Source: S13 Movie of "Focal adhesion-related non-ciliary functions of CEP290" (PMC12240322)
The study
The authors knock out Cep290 with CRISPR/Cas9 in mouse kidney collecting duct cells (mIMCD3), grown so that almost all lack primary cilia, and ask what CEP290 does in cells without cilia, including in microtubule organisation, migration and adhesion.

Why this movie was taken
It is one of three matching live recordings, of wild-type cells and two independent knockout lines; this one is the second knockout line, Cep290 KO2. Cells transiently express human EB3-EGFP (green), a protein that tracks the plus ends of growing microtubules, so moving green marks report microtubule growth. Single panel. Airyscan confocal microscope; each frame is a projection of 5 planes 0.336 µm apart (1.68 µm in total). There are 207 frames, about 2.9 s apart, over about 10 min; the printed clock runs from 0 to 9 min 57 s. Scale bar 5 µm. The authors measured speeds in three dimensions, not in this flat projection.

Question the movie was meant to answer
How do EB3-EGFP marks move in a cell without CEP290, and how fast, compared with wild type?

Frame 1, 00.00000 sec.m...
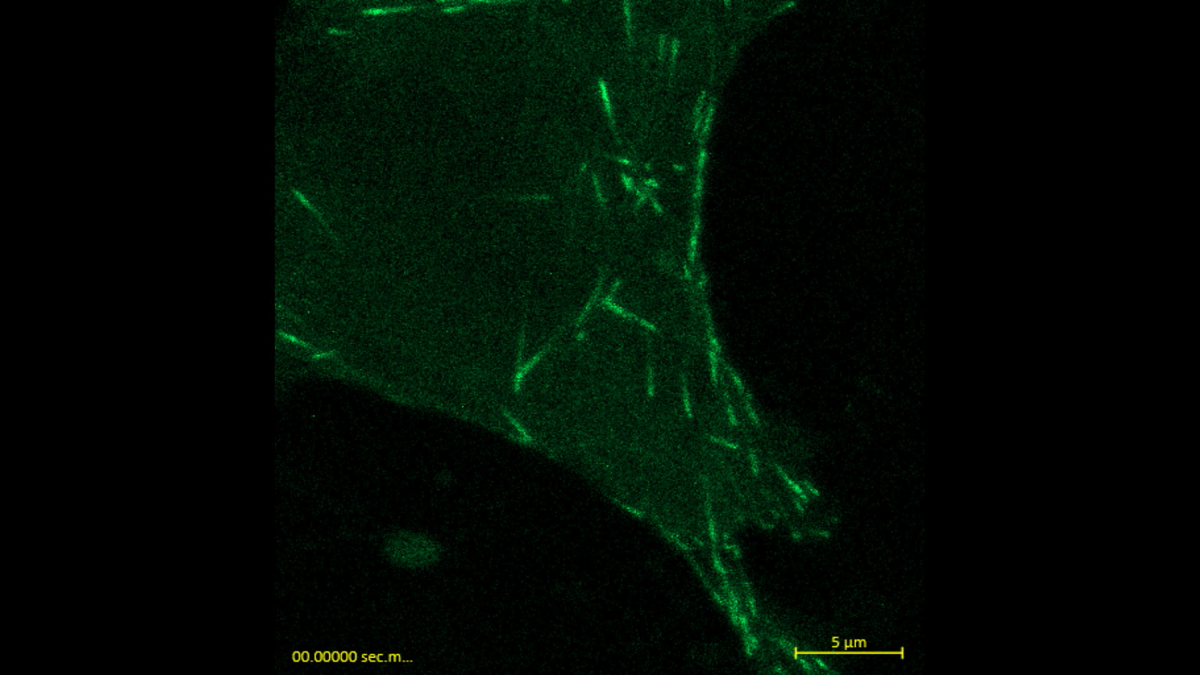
This mIMCD3 cell is still building microtubules without CEP290, since EB3-EGFP already marks dozens of ends that appear to be growing. Microtubules usually grow with their minus ends anchored at the centrosome or Golgi and their plus ends exploring toward the cortex. EB3 binds the GTP-rich cap of a growing end and leaves as the tubulin behind it hydrolyses GTP, so each comet is brightest near the tip and fades rearward; a pausing or shrinking end loses its comet. CEP290 is best known from the ciliary transition zone and from centriolar satellites around the centrosome. With cilia almost absent, the experiment asks whether its loss alters how fast and where microtubules grow.

Short comets pointing several ways crowd together in the upper cell body, possibly around the centrosome, though no marker confirms it. The long comets heading for the lower margin taper back instead toward a second point, about 5 µm nearer the protrusions, where another comet also has its tail. Both points may therefore send ends outward, which later frames must test. Along the concave margin, comets line up with the edge, and others run lengthwise into the narrow protrusions, so microtubules there are bundled or guided by cell shape. The diffuse haze is probably unbound EB3-EGFP. One still frame gives no speed, and only wild-type recordings can show whether any of this is abnormal.

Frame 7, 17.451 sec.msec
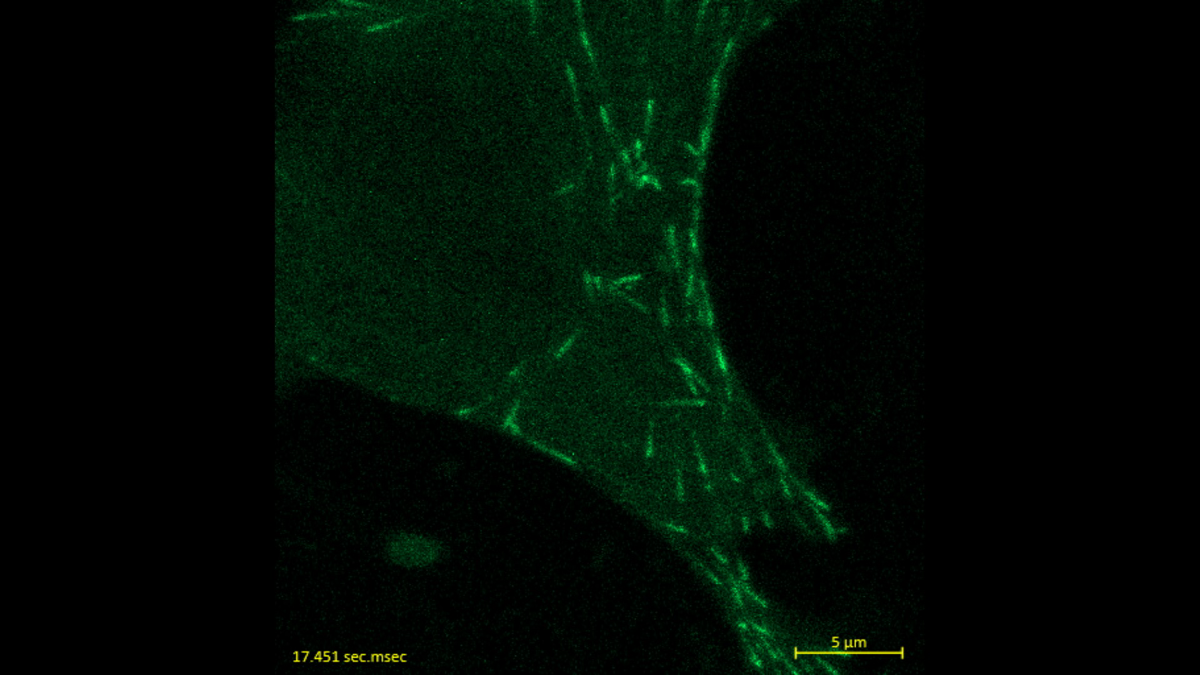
The knockout cell's microtubules are polymerising persistently outward, which supports the direction inferred earlier. Comets leave the upper cluster both away from and toward the protrusions, while the cluster itself stays put and keeps producing short new comets, as expected of a nucleating or anchoring site.

The second site is active too, about 5 µm away and nearer the protrusions: a small patch there resolves into several comets pointing different ways, and another heads from it toward the lower margin. Either site could be the centrosome; the other may be Golgi or another non-centrosomal source, or ends rising into the imaged planes.

Two comets crossing the cell interior advance roughly 3–3.6 µm in 17.5 s, or 0.18–0.21 µm/s; flat projection may underestimate this. One that meets the lower margin continues along it, so the cortex probably deflects growing ends. CEP290 is thus not required for sustained growth, but whether speed differs needs wild type.

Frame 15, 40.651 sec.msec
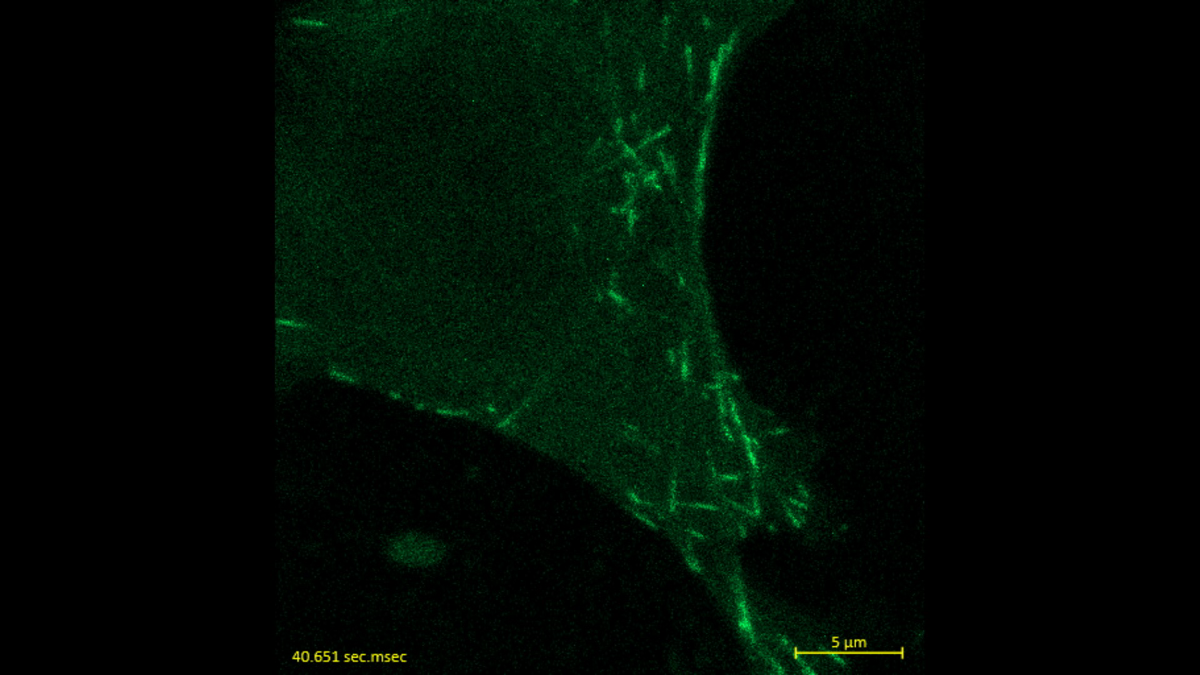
Growth is shifting into the base of the protrusions, where the knockout cell's microtubules meet the cortex and spread. Along the half of the concave margin nearer the protrusions, comets run toward them and gather at their base, while along the far half they run the other way, so the stretch between is left comet-poor. The leading group advances about 2 µm in 11.6 s (0.18 µm/s), matching the interior estimate. From about 29 s, short comets angle off this bundle into a faint veil beyond the margin, probably a thin lamella. Others cross the protrusion bases sideways, so some ends either enter at an angle or are deflected, probably by cortex or other filaments.

More comets follow nearly the same path to the lower margin, suggesting growth along existing microtubules or repeated rescue. Near the shorter protrusion's tip comets become sparse, consistent with ends losing their caps there, although shrinkage itself is invisible to EB3.

The upper cluster stays productive. The second site is brightest around 0:23–0:32, when ends leave it toward the upper cell body and the concave margin, then dwindles to one short comet by 0:40; its output looks episodic, which fits bursts of nucleation but also passing or bending microtubules.

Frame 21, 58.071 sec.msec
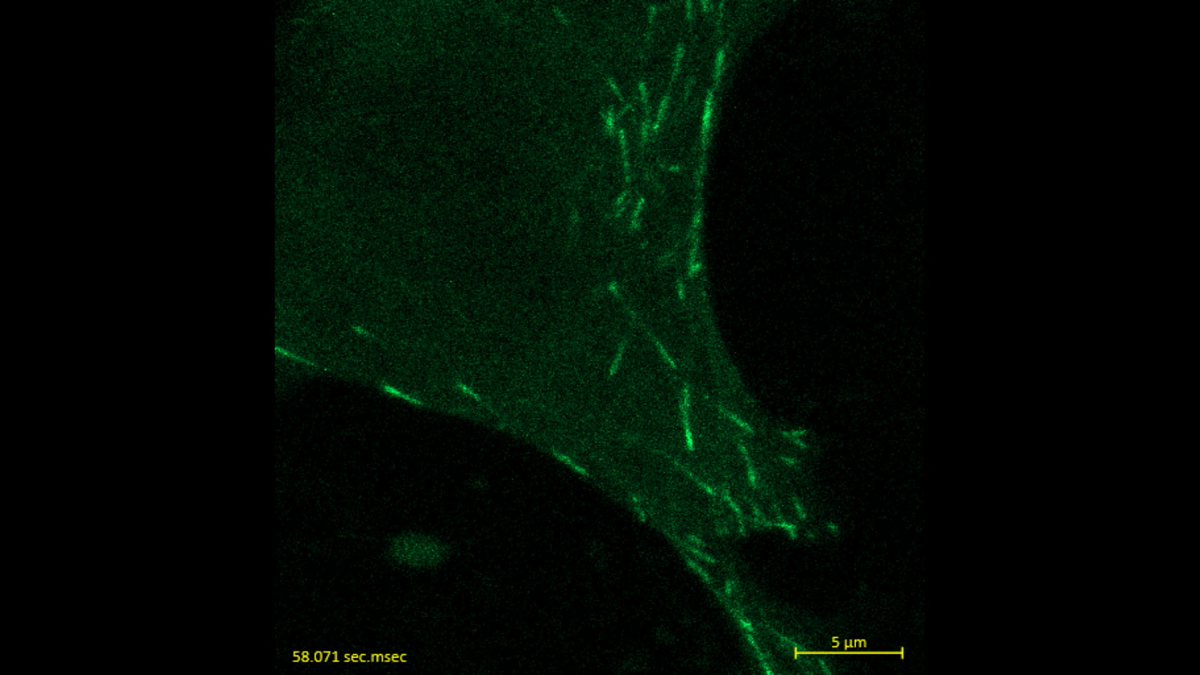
The second site is active again. Two comets diverge from it, one toward the protrusions and one toward the lower margin, while a spot remains at their origin. That favours a local source, although ends emerging from a pre-existing bundle would look similar. The upper cluster has meanwhile loosened into longer, more lengthwise comets, so it looks less like a compact aster.

Interior ends still advance steadily, about 3.2–3.6 µm in 17.4 s (0.19–0.20 µm/s).

Ends reaching the cortex fare differently. One meeting the lower margin bends into the longer protrusion; others reach the notch between protrusions and align along its edge. Some comets reaching the lamella's outer edge dim, probably through pausing or catastrophe. A new group moves down beside the concave margin, refilling its empty stretch.

Far along the lower margin comets travel away from the protrusions, while nearer the protrusions they travel toward them. Growth there diverges, as expected if ends arriving from the interior turn either way at the cortex.

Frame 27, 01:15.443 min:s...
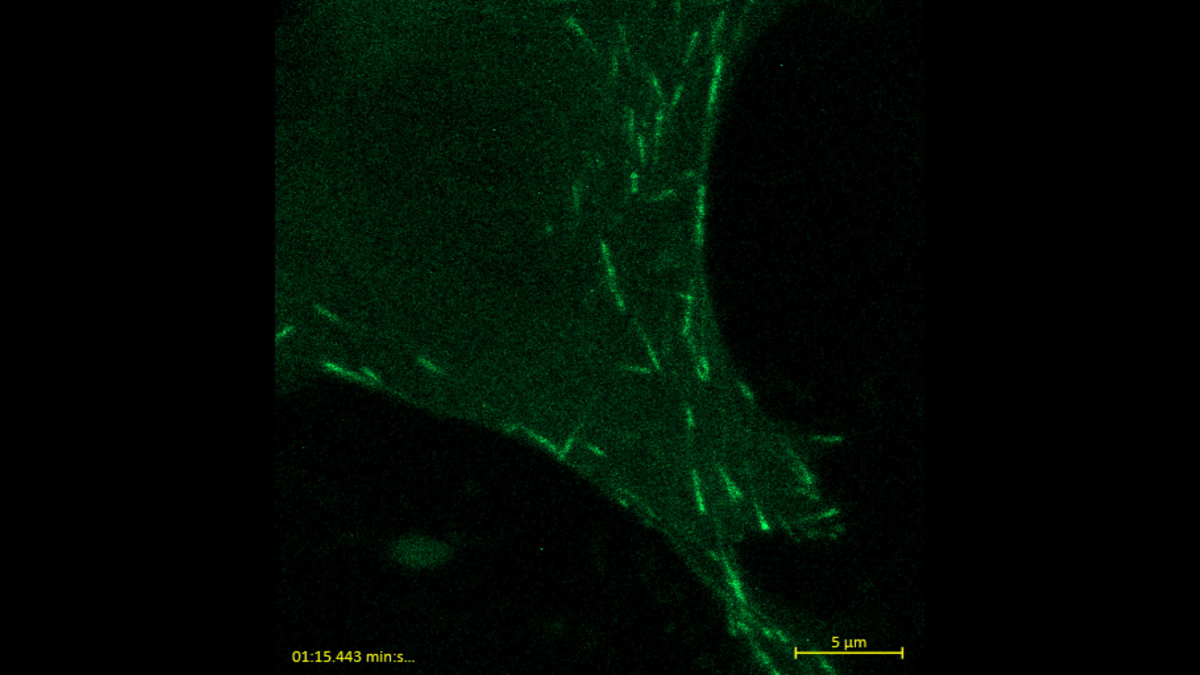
The second site now behaves more like a local source of microtubules, as a stationary spot there elongates into a comet toward the protrusions while another comet leaves sideways and joins the concave margin. Nucleation or rescue would explain this; ends rising into the imaged planes remain possible.

Growth rates vary within this one cell, so my earlier narrow estimate was too uniform. The end heading for the lower margin covers about 4.5 µm in 17.4 s (0.26 µm/s), while the leading end bound for the protrusion base covers only about 2.9 µm (0.17 µm/s) and slows late.

At the notch, one end advances, then stalls for about 9 s. Its comet shortens but does not vanish, as expected when growth slows and the GTP cap shrinks, probably under cortical resistance.

Along the lower margin, three comets on or beside its far stretch grow away from the protrusions, while one nearer the protrusions grows toward them and fades. Plus ends thus point in opposite directions on the two halves of this edge, rather than being interleaved.

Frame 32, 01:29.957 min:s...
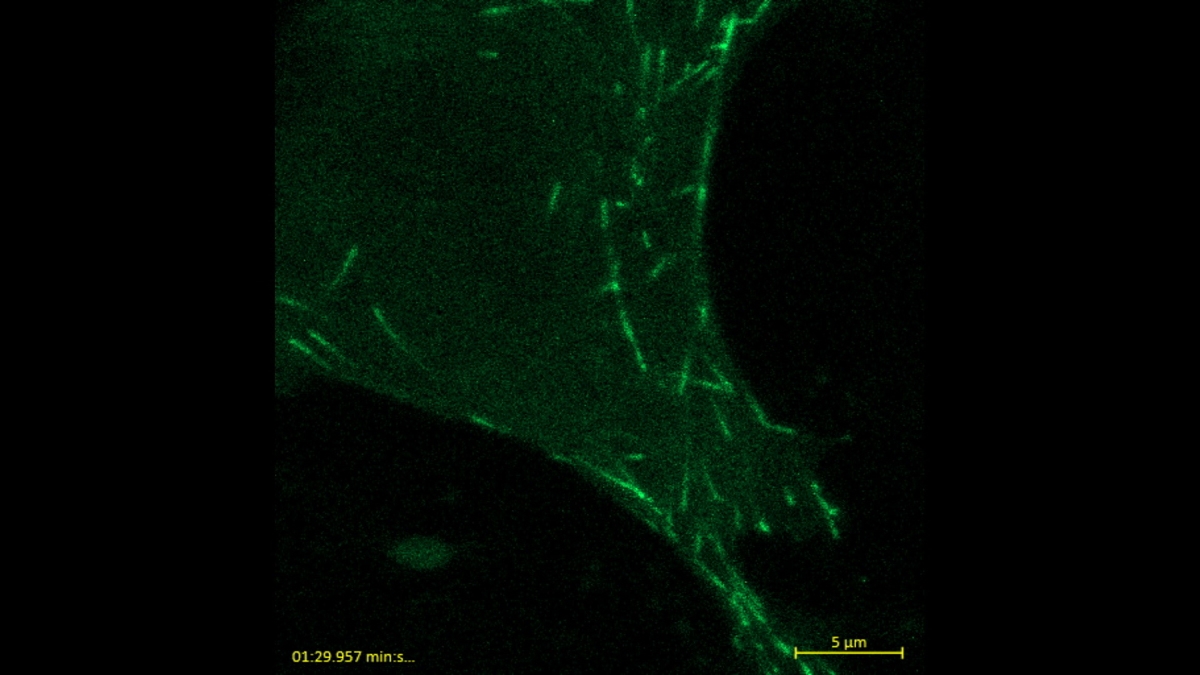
The cell edge is redirecting microtubules rather than simply ending their growth. At the lamella's base the comet following the concave margin forks: one end turns outward along the lamella's edge while another keeps straight on. On the lower margin, comets lengthen and overlap as they run toward the protrusions, so growth there is probably guided by cortex or existing microtubules. At the notch, a comet persists in place throughout while shortening, although a newly arriving end could sustain it. Comets also linger about 9 s at the lamella's outer edge.

Crossing other microtubules is no firm barrier: one sideways end passes lengthwise tracks and covers about 3.9 µm in 14.5 s (0.27 µm/s). A lengthwise comet fades near that crossing, perhaps through catastrophe. An interior end advances at only 0.19 µm/s, while one growing inward from the far end of the lower margin reaches about 0.32 µm/s, widening the range within this knockout cell.

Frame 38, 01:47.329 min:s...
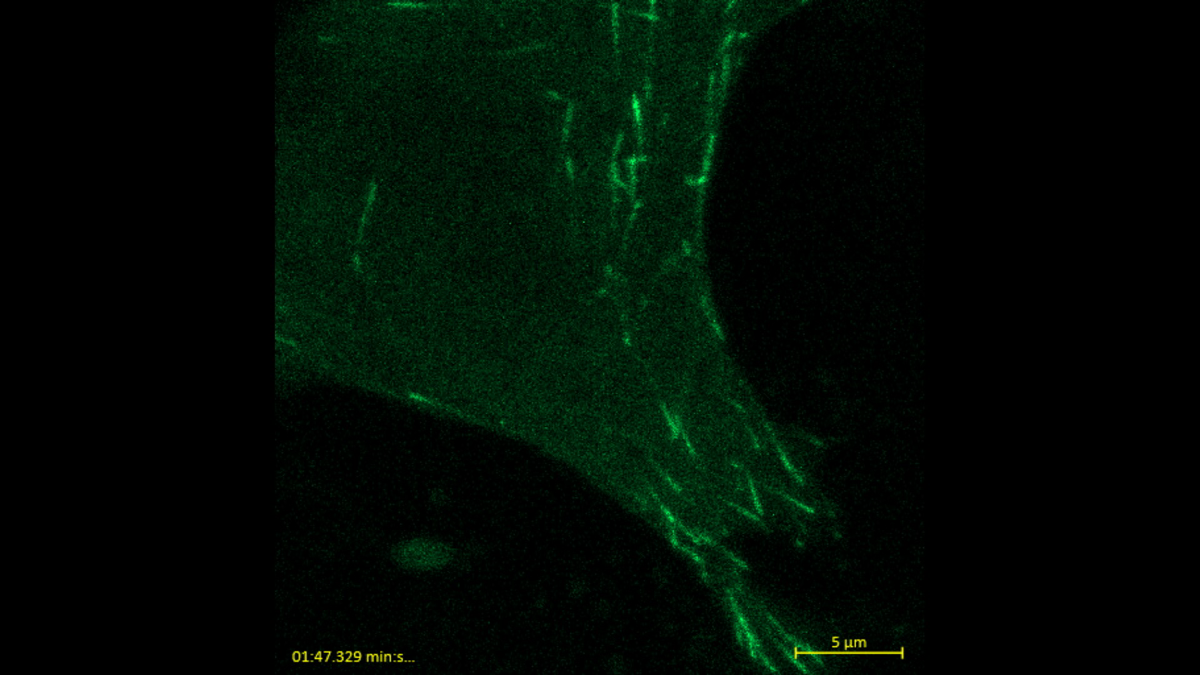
The knockout cell's microtubules are now fanning through the lamella, and the ends that reach its rim are losing their caps. The end that kept straight at the lamella's base grows on into it, covering about 3.2 µm in 17.4 s (0.18 µm/s), while the one that turned outward advances briefly along the edge and fades. A sideways end there is faster, about 3 µm in 11.6 s (0.26 µm/s). The lingering notch comet vanishes by about 1:36, and those at the outer rim dim later, fitting a stall followed by cap loss, though EB3 cannot show shrinkage.

Along the lower margin, grouped comets pass into the protrusion base, some crossing toward the notch, and leave the stretch behind them comet-poor.

Two interior ends grow back toward the upper cell body at roughly 0.19 and 0.14 µm/s, and the second catches up with the trailing part of the first, so their paths meet. The second site has dimmed again after sending ends toward the protrusions, so its visible output fluctuates.

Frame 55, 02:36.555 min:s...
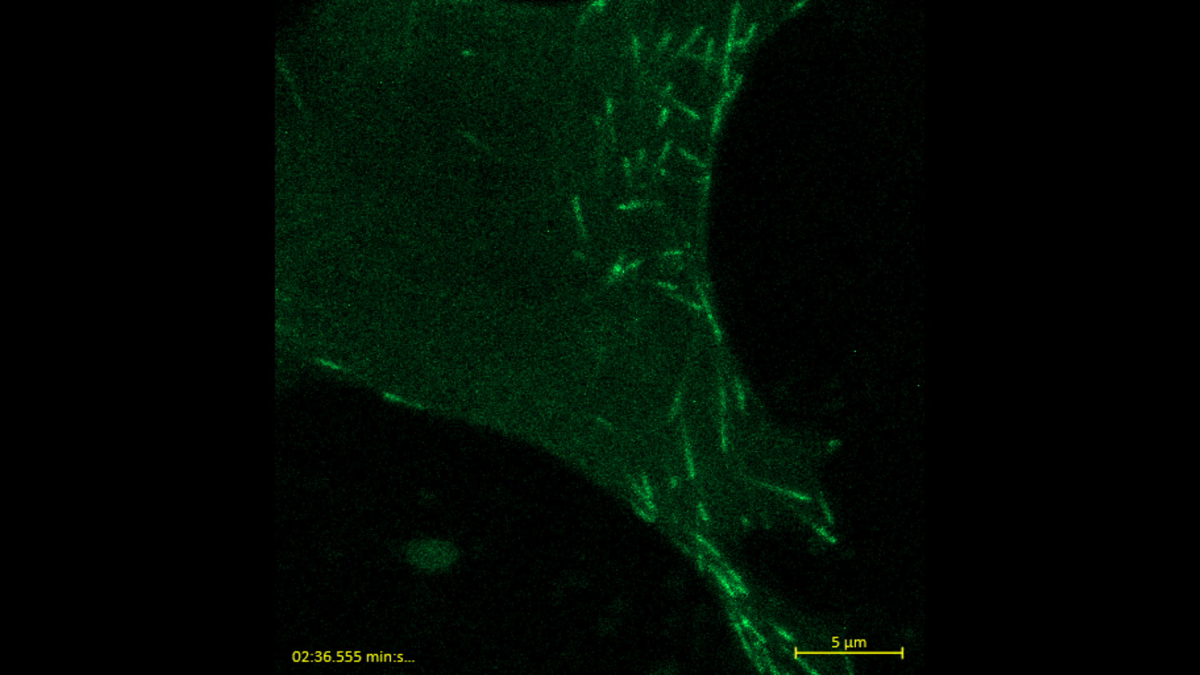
The second site now looks more like a true microtubule source. It dims around 2:13, then by 2:19 shows several crossed comets at nearly the same place, and its bright spot persists to the end. Sideways comets between it and the concave margin suggest some growth feeds that edge. Nucleation from a fixed organelle or repeated rescue would fit. Above it, long lengthwise comets give way to shorter, variously angled ones, perhaps slower or more tilted out of plane.

Individual ends can grow persistently without CEP290: two inward-growing ends each cover about 8 µm in 40 s (roughly 0.20 µm/s). Having met, they diverge, so they do not share one track.

In the lamella, one end reaches the upper edge and its comet bends outward along it around 2:13, then disappears by 2:28, consistent with cortical guidance followed by pausing or catastrophe. Along the lower margin, successive comets still grow away from the protrusions on its far stretch, while others keep filling the longer protrusion, so the divergent polarity of this edge persists.

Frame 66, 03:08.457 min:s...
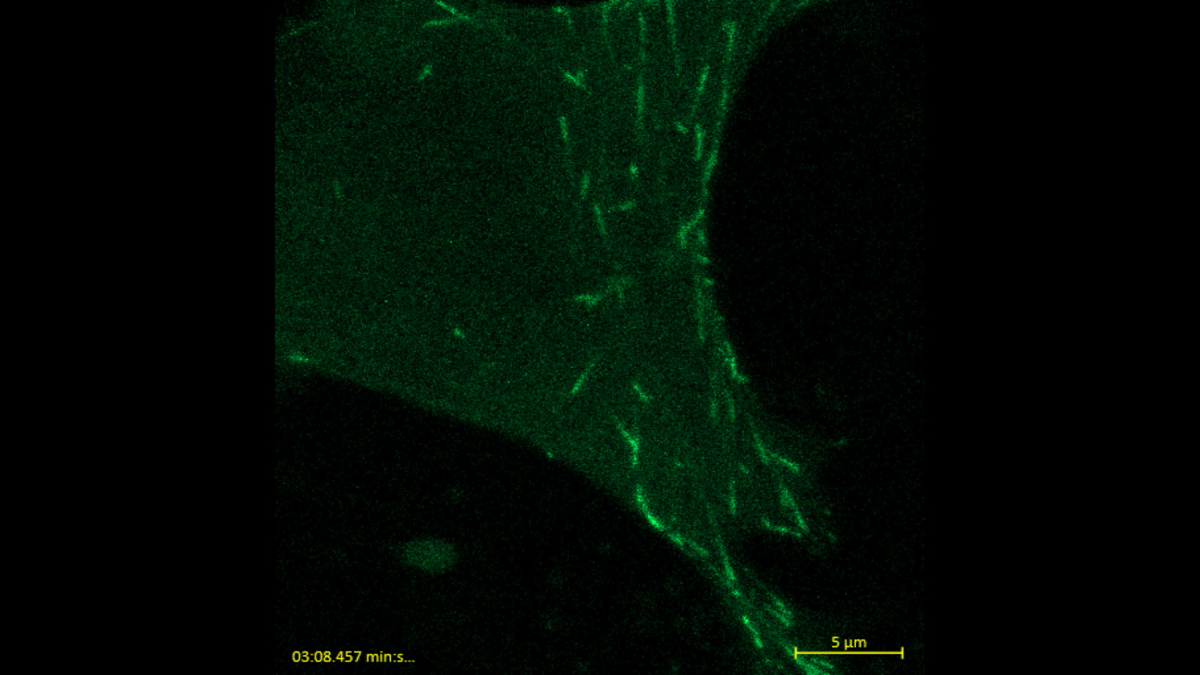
The second site again behaves like a microtubule source in this knockout cell. It dims around 2:42–2:48, then at nearly the same place becomes a small rosette of diverging comets by 2:54, and a comet later leaves it sideways, away from the concave margin. Repeated nucleation fits best, perhaps at the centrosome or Golgi, though ends tilting into the imaged planes are not excluded. Ends below it grow toward the lower margin, one at about 0.18 µm/s over 20 s.

Resistance at the cell edge appears to slow growth. One end entering the lamella advances about 2.8 µm in 8.7 s (0.33 µm/s), then only about 1.3 µm in 11.6 s (0.11 µm/s) near the rim. Earlier comets there stop advancing and vanish, consistent with cap loss.

Several ends reach the lower margin steeply; comets there then lie along it into the protrusion base, suggesting cortical redirection. In the upper cell body, long lengthwise comets return, so the earlier shorter, variously angled pattern was transient.

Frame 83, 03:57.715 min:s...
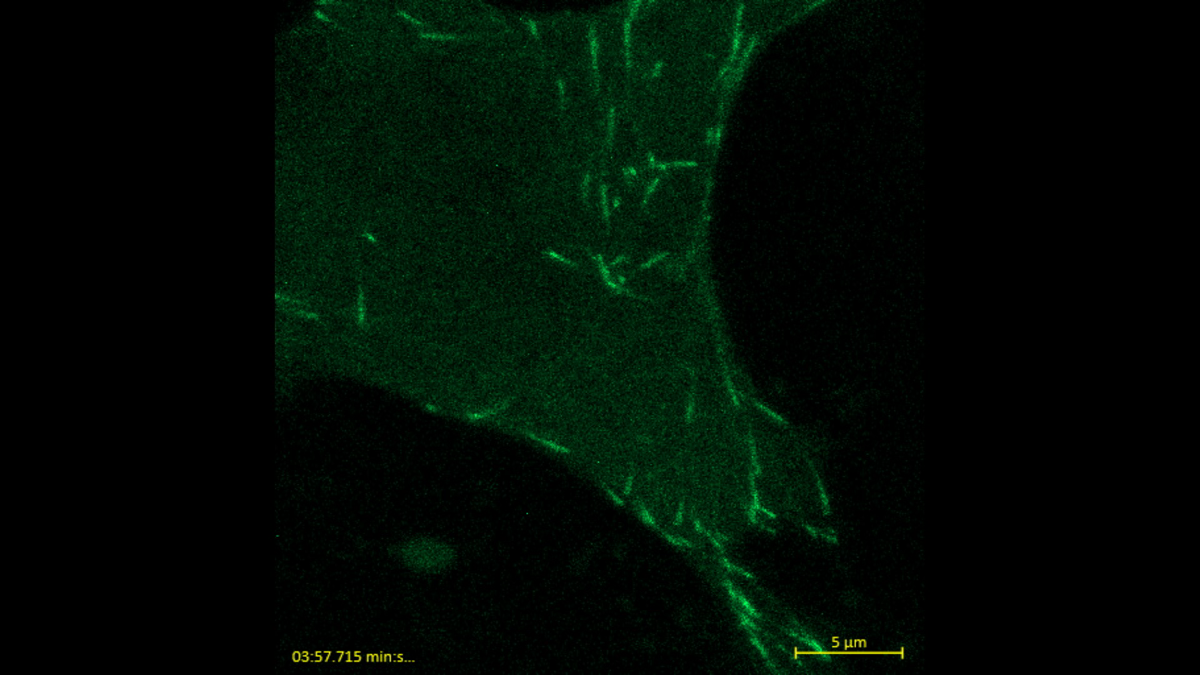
The second site now acts as a sustained microtubule source in this knockout cell. Diverging comets occupy nearly the same spot from 3:17 to 3:57. A fixed nucleating organelle, perhaps the centrosome, fits better than chance crossings, though no marker identifies it.

Two neighbouring ends whose paths trace back toward this site grow side by side to the lower margin at roughly 0.22–0.26 µm/s (3:34–3:49). By 3:57 a comet there bends along the edge, away from the protrusions, while another farther along appears to point toward them, consistent with cortical deflection in both directions.

Growth in the protrusion base comes as a wave: diagonal comets crowd toward the notch around 3:25–3:34, then the interior behind them becomes comet-poor. In the lamella, what is probably one end turns along the outer rim without obvious slowing, so contact there need not cause stalling. Higher in the cell, sideways ends now cross the lengthwise ones toward the concave margin.

